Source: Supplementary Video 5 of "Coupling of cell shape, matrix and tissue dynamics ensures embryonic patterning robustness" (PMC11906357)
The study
The authors follow cells of the inner cell mass (ICM) of mouse blastocysts, where epiblast (EPI) and primitive endoderm (PrE) cells start out intermingled, and ask how cell behaviour relates to fate and tissue pattern.

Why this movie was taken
To see the outline of a single PrE cell inside a whole blastocyst. Large (3×) mosaic blastocysts were made by aggregating one fluorescent 8-cell embryo with two unlabelled wild-type embryos, so only some cells are labelled. No drug treatment is stated. Green: PdgfraH2B-GFP, a nuclear reporter of PrE fate; the cell followed was assigned as PrE from its GFP level. Magenta: membrane tdTomato (mT). Left panel: fluorescence; right panel: the same view merged with brightfield, used to locate the ICM–fluid interface. Live confocal imaging, one frame every 20 min; clock in h:min from 00:00 (stage E3.5 + 3 h) to 08:00. Scale bar 20 µm.

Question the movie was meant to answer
How do the shape and position of a PrE cell behave over time in the intact blastocyst?

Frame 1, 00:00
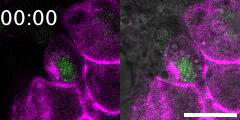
The system is the inner cell mass of a mouse blastocyst, a compact cluster that faces the fluid cavity on one side. From other work, EPI and PrE precursors arise intermingled, largely under FGF/ERK control. They then sort as PrE cells reach and stay at the fluid interface, where they polarise and form an epithelium, while EPI cells remain deeper. Proposed contributors include directed movement, differences in surface tension and adhesion, stronger surface fluctuations of PrE cells (PMC8896887), and retention by apical polarity. Mosaic labelling lets one PrE cell's outline be read against unlabelled neighbours, so the movie can test whether the cell actively changes shape as it moves or is displaced passively.

At the start, the followed cell already expresses the PrE programme, as its nucleus carries PdgfraH2B-GFP. It is roughly 14 by 17 µm, with a slightly elongated nucleus set close to the contact with a labelled neighbour. Its opposite side forms a smooth, rounded dome with no obvious thin protrusion. Membrane tdTomato is concentrated beside the nucleus, probably in an endosomal or Golgi pool, although obliquely cut membrane could look similar. The mT-dark area beyond the dome has the granular texture of unlabelled ICM cells. The study's wider view of this blastocyst, at a nearby depth, puts the cavity about 12 µm beyond the cell and 20 µm from its nucleus, so the cell starts inside the ICM.

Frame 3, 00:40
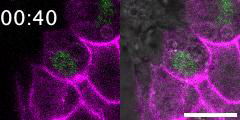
The PrE cell spreads and rounds out within 40 minutes, reshaping its contacts with the ICM. Its visible outline grows from about 14 by 17 µm to nearly 18 by 19 µm. Its inner side now fits a curved pocket between labelled neighbours, one of whose borders bows around it. The smooth outer dome becomes blunter and more angular, perhaps because the cortex there is deforming actively. However, neighbouring junctions also shift by several micrometres and another PdgfraH2B-GFP nucleus enters view, so tissue movement or a changed optical section could contribute.

The nucleus stays single and becomes a broader oval, from about 10 by 5 µm to 11 by 8 µm in section. At 00:20 the cell's mT pool lies across its middle and makes it look like two patches, but PdgfraH2B-GFP is continuous beneath the pool, so there is no sign of division or of a lobed nucleus. The mT concentration is largely lost from this plane by 00:40, favouring a transient endomembrane pool or obliquely cut membrane over a stable structure. Directional migration is not yet demonstrated.

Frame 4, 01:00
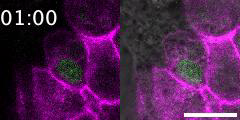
The PrE cell elongates and settles as a wedge between its labelled neighbours. Its outer end stays nearly in place while its inner end reaches about 3–4 µm deeper, taking the visible outline to roughly 16 by 22 µm. The contact that bowed around it straightens, and the nucleus shifts about 3–4 µm inward into the tapered end, keeping its size as a single PdgfraH2B-GFP-positive oval of about 11 by 7.5 µm. The nucleus is therefore carried inward with little deformation.

A more distant neighbour junction barely moves, so drift of the whole tissue does not readily explain the lengthening. Tension along the straightened contact or remodelling of its junctions could draw the cell out, but squeezing by neighbours would give a similar shape. A changed section remains possible because the upper neighbour's GFP-positive nucleus leaves the plane. The outer end is smoothly domed again, making its earlier angularity transient. The cell has changed shape without net movement towards the fluid: unlabelled tissue still separates its outer end from the cavity by about 12 µm.

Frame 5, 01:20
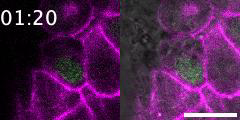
The PrE cell's outer end is blunted as a rounded labelled cell comes to lie directly over it. The dome recedes by about 3 µm and flattens where the two meet, while the outer flank bulges slightly. The PdgfraH2B-GFP nucleus stays in the inner end, so the cell reshapes around a nearly stationary nucleus and makes no clear net advance.

The main change is among its neighbours. The broad, mT-rich contact above the adjacent ICM cell gives way to two separate membranes with a small dark gap, and that cell narrows to an apex. If the rounded cell is the earlier upper neighbour, it has shifted outward by several micrometres, probably as cortical tension rose and adhesion fell. Mitotic rounding is possible, but its central mT patch does not establish it, and a different cell or section could have entered the plane. The PrE cell's flattening therefore fits passive compression, although cortical contraction could contribute.

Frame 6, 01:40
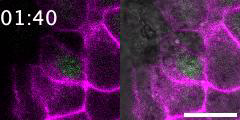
The ICM cells around the PrE cell repack within 20 minutes, and the PrE cell's shape follows the new contacts. Its curved, oblique inner contact becomes nearly straight, and the small gap at its inner corner is replaced by an mT-rich point where four cells seem to meet. Such a vertex could be midway through a neighbour exchange, driven by junctional tension, but no new contact confirms one.

The rounded cell above is replaced by a flatter contact and a faintly GFP-positive nucleus, so its rounding was transient or belonged to a cell at another depth. A dark wedge now separates the PrE cell's mT-labelled cytoplasm from that contact, leaving the cell as an oblique arm towards the fluid side. The wedge may be an unlabelled cell or a fluid pocket, so active protrusion is unproven. The nucleus looks smaller but barely moves. With so many contacts changing together, a shifted section probably contributes, and net migration remains unshown.

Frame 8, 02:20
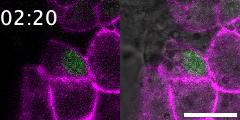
The cells around the PrE cell loosen their contacts, mostly in the last 20 minutes. The deep neighbour rounds up and the upper cell presents a smooth convex border, as expected when cortical tension outweighs adhesion. The mT-dark wedge between them and the PrE cell widens, and the PrE cell's contact with the deep neighbour shortens from roughly 12 to 7 µm. Fluid entering between the cells or an unlabelled cell inserting there would look alike, as brightfield texture does not separate them.

The four-cell vertex persists at 02:00, then resolves: the deep neighbour and the cell beneath now share a border about 4 µm long. This supports the suspected neighbour exchange, although a shifted section could mimic it.

The PrE cell keeps its angular outer arm, showing a persistent asymmetric shape. Its nucleus becomes a clearer 12 µm oval aligned with the exposed flank; stronger PdgfraH2B-GFP may reflect better focus. The nucleus shifts only about 2–3 µm, and not toward the arm's tip, so outward migration remains undemonstrated.

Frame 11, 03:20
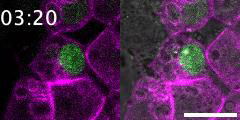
In this plane the PrE cell parts from its deep neighbour and spreads toward the fluid side. Its shared contact persists at 02:40, then opens by 03:00. By 03:20 a dark cleft runs down between the deep neighbour, the PrE cell and the cell beneath. The separation is local: the companion movie of the deep neighbour, which the study assigns as EPI, shows it at another depth still against the PrE cell and sharing a border with the cell beneath. Reduced adhesion, fluid entry or an unlabelled cell inserting could open the cleft.

Meanwhile, the PrE cell's outer edge gradually extends about 4 µm past a nearly fixed junction beneath, and its top meets the upper cell, closing the wedge's outer end. Brightfield places the cavity interface about 6 µm beyond this edge, behind unlabelled tissue, so the cell is not yet at the fluid. It keeps a broad, mT-rich contact with the cell below, a possible anchor for spreading. Its nucleus becomes rounder and shifts only about 2 µm outward, so spreading outpaces displacement. The larger, brighter nucleus suggests a more central section, which could exaggerate the spread.

The outer-lower neighbour shows mT-lined compartments, probably large endocytic vacuoles.

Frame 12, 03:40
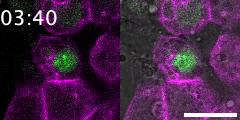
The PrE cell withdraws its angular outer arm and rounds up, held mainly by one broad contact with the cell below. Its pointed lower outer corner pulls in by several micrometres as the upper outer shoulder bulges, so the cell becomes a dome, and its contact with the outer-lower neighbour opens. Rising cortical tension combined with loss of lateral adhesion would explain this. The basal contact stays straight and mT-rich, shortening only from about 15 to 12 µm, which supports its role as the anchor.

The mT-dark cleft beside the deep neighbour widens to about 4 µm and reaches above the PrE cell, where a thin gap reappears. The earlier closure there and the outward spreading were therefore not sustained. Fluid or unlabelled cells could fill the cleft.

The nucleus shifts about 2.5 µm outward, but the junction beneath shifts similarly, favouring shared displacement over migration. Its PdgfraH2B-GFP is clumpier; early chromatin condensation is possible, but so is a noisier or different section. An mT pool reappears on its outer side, perhaps endomembrane.

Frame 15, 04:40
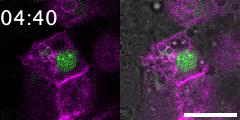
The PrE cell re-extends outward and reaches the fluid while staying anchored to the cell below. Its outer edge advances steadily, by about 5 µm in an hour. It passes through a broad dome at 04:20, then becomes angular with a pointed outer corner at 04:40. The study's wider view of this blastocyst puts that corner at the cavity interface, whereas unlabelled tissue still covered it by about 7 µm at 04:00. The nucleus ends almost where it began, still about 18 µm from the fluid, so the cell body stretches ahead of it.

The mT-rich basal contact keeps a length of roughly 12–14 µm but tilts by nearly 30°, mostly after 04:00, as if the PrE cell and its partner pivot together. Actin-driven protrusion could stretch the cell outward, and so could pulling at its contacts: its top is drawn to a point facing a similar point on the upper cell, probably a small remaining adhesion. The neighbours blur by 04:40, so a shifted section may exaggerate the final angularity.

Vacuole-like compartments persist in the outer cytoplasm. The nucleus remains single and round, so the earlier clumping was probably not mitotic condensation.

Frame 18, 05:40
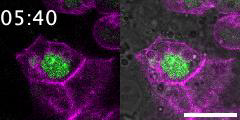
The PrE cell re-adheres to the outer-lower neighbour, then shifts its contents outward over this wider base. From 05:00 an mT-positive border re-forms between the two and spans most of the cell's underside by 05:20. It meets the older basal contact at a clear three-cell junction, so the contact that had opened at 03:40 seems to be restored.

From 05:00 to 05:40 the nucleus moves about 4 µm toward the outer tip while this junction stays almost fixed. The tip, after retracting slightly, regains about 3 µm. This is the best evidence so far for movement relative to neighbours, perhaps by actomyosin pulling the nucleus behind an outer extension already at the fluid. The nucleus now lies about 14 µm from the cavity at 05:20, against roughly 18 µm at 04:40. However, its larger PdgfraH2B-GFP section suggests a more central plane, so the shift may be overstated.

The pointed top retracts into a smooth dome, consistent with losing the suspected adhesion to the upper cell. A new spike at the outer shoulder at 05:40 could be a protrusion or a tethered corner. Brightfield shows smooth fluid against the tip and the flank below it, while granular unlabelled ICM still lies over the dome.

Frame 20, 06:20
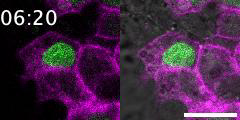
The PrE cell and its neighbours pivot together, so it now sits across the outer-lower neighbour, with its former deep anchor as a side wall. The contact with the inner neighbour shortens from about 12 to 9 µm by 06:00, then stands almost upright by 06:20. Their three-cell junction shifts several micrometres in the same general direction as the nucleus, so much of the nuclear displacement is probably shared. The inner neighbour also bulges upward, and its border with the outer-lower neighbour becomes strongly mT-positive, suggesting tighter packing or a clearer section.

An mT-lined compartment beside the nucleus, probably a vacuole, indents it at 06:00. By 06:20 the compartment is gone from view and the nucleus is smooth, with a flattened base.

The shoulder spike persists at 06:00, then gives way to a broad dome. The outer lobe belongs to the followed cell: until 06:00 it holds a compartment about 4 µm wide, weakly positive for both GFP and mT, that has kept 7–9 µm from the nucleus since 04:00 inside the same outline. This is probably an endosomal, autofluorescent or engulfed body rather than a second nucleus. The tip stays at the cavity interface, so the pivot reorients the cell without taking it off the fluid.

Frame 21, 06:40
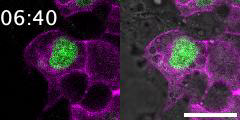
The PrE cell pulls its outer side into a smooth dome and keeps its side contact with the inner neighbour, while its support beneath changes. That contact, now upright, lengthens from about 9 to 11 µm. The outer edge, nucleus and contact all shift roughly 2 µm inward, so this looks like shared displacement rather than further migration; the dome still lies against the fluid. The PdgfraH2B-GFP nucleus turns more upright and loses its flattened base, perhaps as pressure from below eases. Small mT-lined compartments lie in the cytoplasm on both sides of it, consistent with vacuoles.

Below, two rounded, mT-poor spaces about 9–10 µm wide replace much of the labelled neighbours' cytoplasm, leaving a thin labelled strand along the outer flank. They are most likely the neighbours' own nuclei, which exclude a membrane marker: the study's wider view shows an oval nucleus-like body in the lower neighbour at this time. They keep weak mT well above the cavity's, which argues against open fluid; large vacuoles remain possible. The simultaneous loss of the thick mT-rich border also fits a shifted section. No clear membrane separates the strand from the PrE cell, so whether it is a PrE process or the stretched neighbour is unresolved.

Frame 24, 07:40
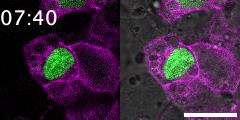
The PrE cell probes outward, then shortens as its rounding inner neighbour bulges toward it. Its outer end extends by nearly 4 µm into a sharp point at 07:20, but the point is gone by 07:40, consistent with a short-lived actin-driven protrusion. The outer edge ends where it began, while the inner contact moves about 3–4 µm outward. The nucleus shifts about 4 µm, mostly toward the cell below, in step with its contacts, so shared displacement still explains this step better than migration. The cell's whole outer-lower flank, roughly 15 µm, now faces smooth fluid, and its nucleus lies only about 9–10 µm from it.

A continuous mT-rich contact, visible from 07:00, separates the PrE cell from the cell beneath; the unresolved strand at 06:40 therefore most likely belonged to that neighbour. The neighbour loses the strand and forms a compact lobe as a dark gap opens below it, consistent with retraction and weakened adhesion, although a shifted section is possible. The rounded mT-poor spaces are no longer distinct.

A roughly 4 µm mT-lined compartment persists beside the nucleus and flattens it. Similar vacuole-like compartments fill the outer lobe, perhaps reflecting endocytosis; one continuous outline encloses lobe and nucleus, so both belong to this cell.

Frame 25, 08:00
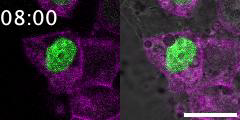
The PrE cell re-extends a pointed corner along the cavity interface while its neighbours pack more closely. Its outer dome becomes a wedge, but the tip lies less than 1 µm beyond the earlier edge, so the cell has mainly changed shape. Actin-driven protrusion or tension along its flattened top could draw out the corner, as in the brief point at 07:20.

The bulging inner neighbour flattens, and their contact straightens and lengthens to roughly 13 µm, as expected if adhesion gains over cortical tension. Labelled cytoplasm now occupies much of the gap beneath. The nucleus shifts about 3 µm away from the lower cell and regains a smooth oval with a dark central spot, probably a nucleolus; the compartment indenting it shrinks or leaves the plane. The mT-rich lower contact also disappears; with blurrier membranes, a shifted section is likelier than fusion.

Vacuole-like compartments and cytoplasm run without a break from nucleus to tip. Over eight hours, the cell repeatedly extends and retracts at its outer side, yet its position has changed: it began about 12 µm behind the interface and now lies against the fluid, with its nucleus about 10 µm from it instead of 20. Active migration, retreat of neighbours or both could have produced this.

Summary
In the blastocyst ICM, PrE and EPI precursors start intermingled. Other work indicates that PrE cells sort to the fluid interface and are retained there as they polarise. The followed cell carries nuclear PdgfraH2B-GFP in one nucleus throughout and does not visibly divide.

It begins as a smooth dome inside the ICM (00:00), with about 12 µm of unlabelled tissue between it and the cavity in the study's wider view of the same blastocyst. It becomes a compact wedge among labelled neighbours (01:00–01:20), and its contacts remodel from 01:40. A cleft opens in this plane between it and its deep EPI neighbour by 03:00, and at 03:40 it rounds up on one broad, mT-rich contact. It then extends outward, and its pointed corner reaches the fluid interface at 04:40. The nucleus follows from 05:00 to 05:40. The cell pivots over the outer-lower neighbour (06:20), becomes a dome (06:40), sharpens briefly (07:20) and ends as a pointed wedge along the fluid (08:00).

The outer edge goes from about 12 µm behind the fluid to touching it, and the nucleus from about 20 to 10 µm away. Protrusion, changing adhesion and neighbour movement probably all contribute.

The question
The PrE cell's shape is clearly dynamic: rounded states (00:00, 03:40, 06:40) alternate with outward-pointing ones (04:40, 07:20, 08:00). This fits repeated protrusion at the outer side.

Its position also changes: it moves from inside the ICM to the fluid interface and then stays there, consistent with sorting followed by retention. The order is informative, as the outer edge arrives first (04:40) while the nucleus is still about 18 µm away, and the nucleus then approaches over a nearly fixed junction. That resembles protrusion-led movement. Captions of this study's other videos report failed segregation in Rac1 and aPKC mutants, in line with a need for protrusion and polarity.

Active migration is still not proved. The nucleus often shifts with neighbouring contacts, the lower neighbour retracts late, and early distances to the fluid come from a nearby depth. One plane, changing focus and no actin marker leave passive displacement possible. In isolated ICM cells, stronger PrE surface fluctuations, mainly blebs, were proposed to drive sorting without directed migration (PMC8896887); 20-minute frames cannot exclude this.

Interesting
PdgfraH2B-GFP in the nucleus roughly doubles between 01:00 and 04:00 at a similar nuclear cross-section (about 60 µm²), while mT does not brighten, so better focus alone is unlikely. Stable H2B-GFP accumulation or strengthening PrE commitment fits; confidence is moderate. Whole-nucleus GFP against a constitutive nuclear marker, with GATA4 or SOX17 staining, would distinguish them. The rise precedes arrival at the fluid, so fluid contact probably does not trigger it.

Vacuole-like compartments occupy the outer cytoplasm, and brightfield shows them clearly near the tip at 08:00. They could reflect apical endocytosis or early polarity. I am fairly confident they exist, but not of their function. A fluid-phase dextran pulse, with LAMP1 and aPKC staining, would test this.

The cleft beside the PrE cell (03:00–03:40) is local: at another depth the deep neighbour still touches the PrE cell at 03:00–03:20, is narrowly separated at 03:40 and touches again by 04:00. Transient fluid pockets could loosen contacts and aid sorting, but unlabelled cells could look identical; confidence is low. Labelling every membrane, adding extracellular dye and imaging in 3D would decide.

